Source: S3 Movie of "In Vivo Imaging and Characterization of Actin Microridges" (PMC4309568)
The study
The authors image living zebrafish larvae to characterise actin microridges, the labyrinth-like, actin-containing ridges on the surface of superficial epithelial cells, and to study what regulates them.

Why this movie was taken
It is part of the basic description of microridges in intact, untreated animals. The larva is 2.5 days post fertilization, anaesthetised and mounted in agarose. GFP-UtrCH (the actin-binding domain of utrophin fused to GFP, described as detecting more stable F-actin) is transiently expressed in epithelial cells from the krt4 promoter and shown here in greyscale; brighter means more labelled F-actin. It is a single-panel, close-up view by spinning disk confocal microscopy; the related figure shows maximum intensity projections. Images were taken every 1 min for 20 min (21 frames), with the time printed at the bottom. No scale bar is visible in the frames supplied. The thin green strip at the right edge is not explained and may be a leftover from cropping.

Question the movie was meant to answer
How do individual microridges and their overall pattern behave over minutes in an intact animal, if they change at all?

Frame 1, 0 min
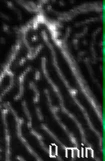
The outermost skin cells of this zebrafish larva form a flat, tightly joined sheet, and each cell's apical surface is folded into microridges, low protrusions filled with F-actin. Other work on zebrafish skin shows that these ridges are built from F-actin networks that need Arp2/3, form when peg-like protrusions coalesce, and help organise the surface glycan layer (PMC6704121, PMC7535935). GFP-UtrCH binds the more stable filaments, so its brightness reports both where F-actin lies and how much probe each cell makes.

Here one cell tapers into a corner between two F-actin-rich borders. The strongest label sits at their meeting point, probably a multicellular junction where cortical actin from adjoining cells adds up. On the side of the long border the cell has organised its actin into long, evenly spaced ridges parallel to that border, the outermost reaching almost into the corner. Toward the shorter border the ridges are short, bent or broken, one corner ridge curls into a loop, and the isolated spot inside it could be a peg or a very short ridge. The neighbouring cell across the long border has fainter, more winding ridges, probably because it expresses less probe.

A single frame cannot show whether these gaps and free ends are fixed or are sites of breaking and joining; the next 20 minutes of this intact, untreated skin will test that.

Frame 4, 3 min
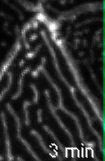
The cell is remodelling its microridges by breaking and rejoining them locally, while the long parallel ridges keep their course and spacing. Within the first minute one ridge in the cell's interior splits in two, and by 2 min a curved ridge has come away from the shorter border. Near the corner, the loop around the isolated spot opens by 2 min; by 3 min its detached part has condensed into a bright patch as its other arm fades, perhaps because F-actin is being redistributed or the fragment is contracting.

Joining happens alongside: between 2 and 3 min a short free ridge fuses with the end of its long neighbour, making a fork, and a side bump becomes a clear bridge between two long ridges. Some of the gaps and free ends noted at the start are therefore active sites. Probably actin turns over and branches there, perhaps under myosin tension, though neither is labelled. The isolated spot persists, so it is a lasting structure, consistent with a peg.

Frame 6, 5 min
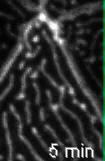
The cell's new connections prove short-lived: it makes and undoes several within a minute or two while the overall ridge layout holds. By 4 min the loop around the isolated spot has largely closed again, its condensed patch touching one arm as the faded arm regains F-actin, so the earlier break was reversible. A short interior ridge joins its long neighbour at 4 min and is free again by 5 min. The fork formed by 3 min has also come apart, leaving its short branch as a bright, peg-like spot.

A new crosslink joins the long ridges too. By 4 min an interior ridge sends a short link from its bend to the ridge beside the long border, and by 5 min F-actin is concentrated at that bend and at the bridge between the two interior ridges. The ridge beside the long border, continuous until 4 min, is beaded with dim gaps by 5 min, which qualifies my earlier note: these ridges keep their course but not always their continuity. Probably filaments are lost between spots while they cluster or assemble at others; small height changes could add to the beading.

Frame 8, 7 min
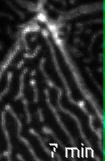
The cell is repairing and joining ridges over this interval while shifting F-actin among them. The beaded ridge beside the long border is continuous again by 6 min, so those gaps were a brief local loss of F-actin, or of ridge height, rather than a lasting break. It now bends sharply and by 7 min carries one bright focus at that bend. Two neighbouring interior ridges connect at their ends at 6 min and remain joined as a hairpin at 7 min. Nearby, two short segments that were separated at 5 min appear to link end to end by 7 min, though only weakly.

Connections are being lost as well. The link from the interior ridge's bend to the ridge beside the long border fades by 6 min, and the bridge between the two interior ridges, rich in F-actin at 5 min, has thinned almost to nothing by 7 min. The isolated spot inside the loop dims too, so this probable peg is losing F-actin or height while staying in place. Meanwhile the loop's corner-side edge gathers F-actin, first as spots at 6 min and then as a bright band at 7 min. Filaments are probably disassembling at one site and assembling or clustering at another, though direct transfer cannot be seen. The wider ridge layout still holds.

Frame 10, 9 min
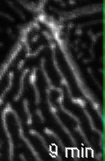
The cell is now building connections from its free ends and spots, and some of them last. By 8 min one interior ridge has joined its neighbour at the neighbour's bend, just as the older bridge lower down between these same two ridges is gone. At 9 min the new link remains, with bright F-actin foci on both ridges just beyond it. Nearby, two peg-like spots merge with a short ridge by 8 min, and F-actin then concentrates in one bright focus at 9 min. This supports the idea that pegs can be added to ridges, probably by local actin assembly bridging the gaps. The hairpin also persists, its apex broader and brighter.

Breakage continues: the two segments that seemed weakly linked end to end at 7 min are separating at 8 min and clearly apart by 9 min. The loop's corner-side band also loses most of its F-actin by 9 min. The isolated spot inside it brightens and elongates at 8 min, so its F-actin content or height fluctuates. The long ridges still keep their general course.

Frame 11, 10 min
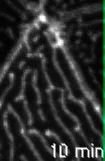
The cell is joining more ridges while the F-actin foci of the last note disperse, leaving its ridges more even. The foci on either side of the interior link are gone by 10 min, yet both ridges and a thin link remain. The short ridge that absorbed two peg-like spots is likewise continuous after losing its bright focus. Such foci are therefore probably brief bursts of assembly or clustering that spread or disassemble, and a connection can outlast them.

Three new contacts form within this minute. The free end of a long interior ridge meets the loop's lower arm, which loses F-actin along its former free tip. Two short segments join, leaving a side spur. Near the corner, the ridge beside the long border meets it at an intense focus, perhaps coupling ridge actin to the junctional cortex, though overlap in projection could mimic this. The hairpin's apex thins and dims but still appears joined. The parallel layout persists.

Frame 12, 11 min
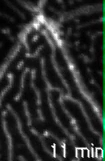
The cell has undone all three contacts it made a minute ago, while forming new ones elsewhere, so joining and breaking both happen within a minute. The long interior ridge pulls away or disassembles back from the loop's lower arm, which regains F-actin along its free tip: the arm has switched back to its former path. The pair of short segments splits again, with the side spur now ending the upper piece. Beside the long border, the ridge is separate once more, weakening my suggestion of coupling to the junctional cortex; that contact was transient or overlap in projection. The hairpin also appears open at its apex.

Meanwhile the ridge beside the long border links at its bend to its interior neighbour, just below the existing bridge, and the lower freed segment seems to reach the ridge below it. Probably small local changes in actin assembly, perhaps with tension, decide which neighbours connect, since the ridges' spacing and direction barely change.

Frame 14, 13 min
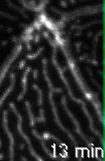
The cell is dismantling its interior crosslinks, and in doing so it leaves two ridges with exchanged parts. By 12 min the ridge beside the long border has lost its link to its interior neighbour, whose freed end briefly carries a bright F-actin focus. The adjacent bridge then also lets go, leaving a short spur by 13 min. The upper part of the neighbour now runs on, through the link made at 8 min, into the lower part of the other interior ridge, while its own lower part starts at a free end. The ridges are separate and parallel again, but rewired.

As it loses its interior link, the ridge beside the long border makes a thin contact with that border at its bend at 12 min, gone by 13 min; overlap in projection could mimic this. Another interior ridge breaks near its upper end by 12 min and stays broken, while its lowest fragment reaches sideways to a neighbouring ridge by 13 min. In the corner, the loop's arm along the shorter border fragments, freeing its lower arm as a short curved ridge, and the isolated spot now lies close to the border's patchy F-actin. Probably local filament disassembly or severing opens these links while assembly elsewhere makes new ones; tension could contribute. The bright focus on the lower ridges lasts through this interval, so not all foci disperse quickly.

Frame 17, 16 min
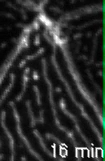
The cell is still trading ridge connections, and here a ridge gives rise to a peg-like spot. The spur left by the lost bridge thins at 14 min, concentrates F-actin at its tip by 15 min, and is a separate, dimmer spot at 16 min. Pegs can therefore come from ridges as well as join them, probably by disassembly or severing at the spur's base.

Other contacts are brief. Lower down, the two ridges that exchanged parts are bridged again at 15 min and separate at 16 min, one keeping a bright F-actin focus near where the bridge was. A crosslink between two short interior ridges is gone at 14 and 15 min but back in the same place at 16 min. Near the corner, the isolated spot brightens strongly at 14 min and joins the tip of the ridge beside the long border only at 15 min, while the curved ridge straightens and reaches toward another spot.

The ridge beside the long border dims to a near-gap below its bend at 14 min, is whole again by 15 min and has lost the sharp bend, perhaps because its lost crosslinks no longer pull it sideways. The lower ridges separate by 14 min and their focus fades by 16 min, so it too was temporary, as were the foci along the long border.

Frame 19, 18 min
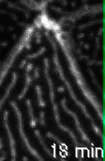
The cell again releases a crosslink while keeping the ridges it joined. The link between the two short interior ridges, back at 16 min, is weak at 17 min and gone by 18 min, when one ridge ends in a bright F-actin focus. Because this link keeps opening and reforming in one place, the facing ends probably stay competent for actin assembly. The short ridge above also gathers F-actin at its lower end, but a gap still separates it from the next segment.

The peg-like spot shed from the spur recovers F-actin at 17 min and persists, so its earlier dimming was not the start of its loss. Another bright spot nearby fades to a faint short streak, and the isolated spot near the corner dims, so individual pegs fluctuate independently. The ridge beside the long border, touching it near the corner at 16 min, is clearly separate from 17 min, again suggesting brief contact or overlap. F-actin spreads more broadly at the corner junction, while the parallel ridges hold their layout.

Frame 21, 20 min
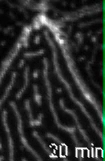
The cell rebuilds the crosslink it released two minutes ago, and its overall layout stays put to the end. The two short interior ridges are still apart at 19 min, one having lost its bright end focus, but by 20 min an F-actin-rich bridge joins them into a U. This return supports the idea that these facing ends stay competent for assembly. The neighbouring long ridge also gathers F-actin at its lower bend and extends a spur toward the next ridge, near where the two were bridged at 15 min, but stops short of it. At 19 min the ridge beside the long border again makes a thin contact with that border at the site touched at 12 min, and it is gone by 20 min.

Near the corner, the curved ridge straightens and the isolated spot becomes compact and brighter, so its dimming was again a fluctuation. The faint streak recovers and condenses into a peg-like spot, while the peg shed from the spur dims. A bright F-actin focus also appears along the long border at 20 min.

Over 20 minutes, then, this intact cell changes the spacing of its long ridges by only about a tenth and their direction by a few degrees while continually rewiring individual ridges, probably through local actin turnover; tension remains untested here.

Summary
This superficial skin cell carries F-actin-filled apical ridges, seen with GFP-UtrCH, between F-actin-rich borders. Ridges break, join and redistribute F-actin locally while keeping their general spacing and direction. Breaks appear within the first 3 min. The ridge beside the long border beads at 5 min and is whole again by 6. A hairpin forms at 6 min and opens by 11. Three contacts made at 10 min are undone at 11. Between 8 and 13 min an interior ridge links to its neighbour and then loses its original lower part. From 14 to 16 min a leftover spur becomes a peg-like spot, a bridge between two lower ridges exists only at 15 min, and a crosslink between two short ridges, absent at 18 and 19 min, is back at 20. F-actin foci come and go, often without lasting change to the ridge. Local actin assembly, disassembly and severing probably drive this, perhaps with myosin tension, but none was measured here. In other zebrafish work, blocking Arp2/3 breaks ridges down (PMC6704121), blocking myosin II shortens them (PMC4895443), and moving actin clusters accompany local rearrangement (PMC10238495). What rewiring does for the cell is untested; it might let a surface fold adjust without being rebuilt.

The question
Individual microridges are dynamic: within one or a few minutes they split, fuse, bend, shed or absorb peg-like spots and change F-actin content. The layout is much steadier: spacing of the long ridges changes by about a tenth, mean direction stays within about 4 degrees of its starting value, and long ridges run roughly parallel to the long border from 0 to 20 min. The detailed pattern does drift: its correlation with the first frame is 0.87 after 1 min, about 0.5 by 12 min, and changes little afterwards. Compare 0, 7, 10, 16 and 20 min for pattern and connectivity, and 10 with 11 min for speed. The movie answers clearly for this part of one cell. It answers only partly in general: one-minute sampling can miss brief contacts, projection can mimic contacts or hide height changes, there is no scale bar, and neighbouring cells are too faint to judge well. In the paper's 15-min-interval movie of another cell, little of the first pattern is left after 105 min, so steadiness over 20 min need not mean permanence. Neither movie shows mechanism.

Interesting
1. Ridges exchange partners. At 0 and 7 min an interior ridge's upper and lower parts are continuous; at 10 min a branched link joins it to its neighbour; at 13, 16 and 20 min its upper part continues into the neighbour's lower part, leaving its own lower part with a free end. Crosslinks could be exchange intermediates. Fairly sure; test with faster 3D imaging and a membrane marker.

2. Connections recur at the same sites. The crosslink between two short ridges is present at 13, 16 and 20 min with gaps between; the ridge beside the long border touches that border at one site at 12 and 19 min; a spur at 20 min grows near the site bridged at 15 min. Such sites may retain actin nucleators or a low membrane fold, or simply be where ridges lie closest. Sure of the first recurrence, moderately of the others, unsure of cause; co-image membrane and Arp2/3, and inhibit Arp2/3.

3. Loops open without the pattern becoming more aligned. The corner loop becomes a short bar, and the curved ridge on the shorter border begins to come away by 2 min and is well separated by 7. Yet overall alignment shows no trend, and the ridge beside the long border starts nearly straight, bends from 5 to 13 min and straightens again, so straightening is recovery, not steady maturation. Ridges are reported to become parallel by 96 h of development (PMC10238495), but 20 min does not show that trend. Fairly sure for this cell; quantify many cells for longer, with myosin inhibition.

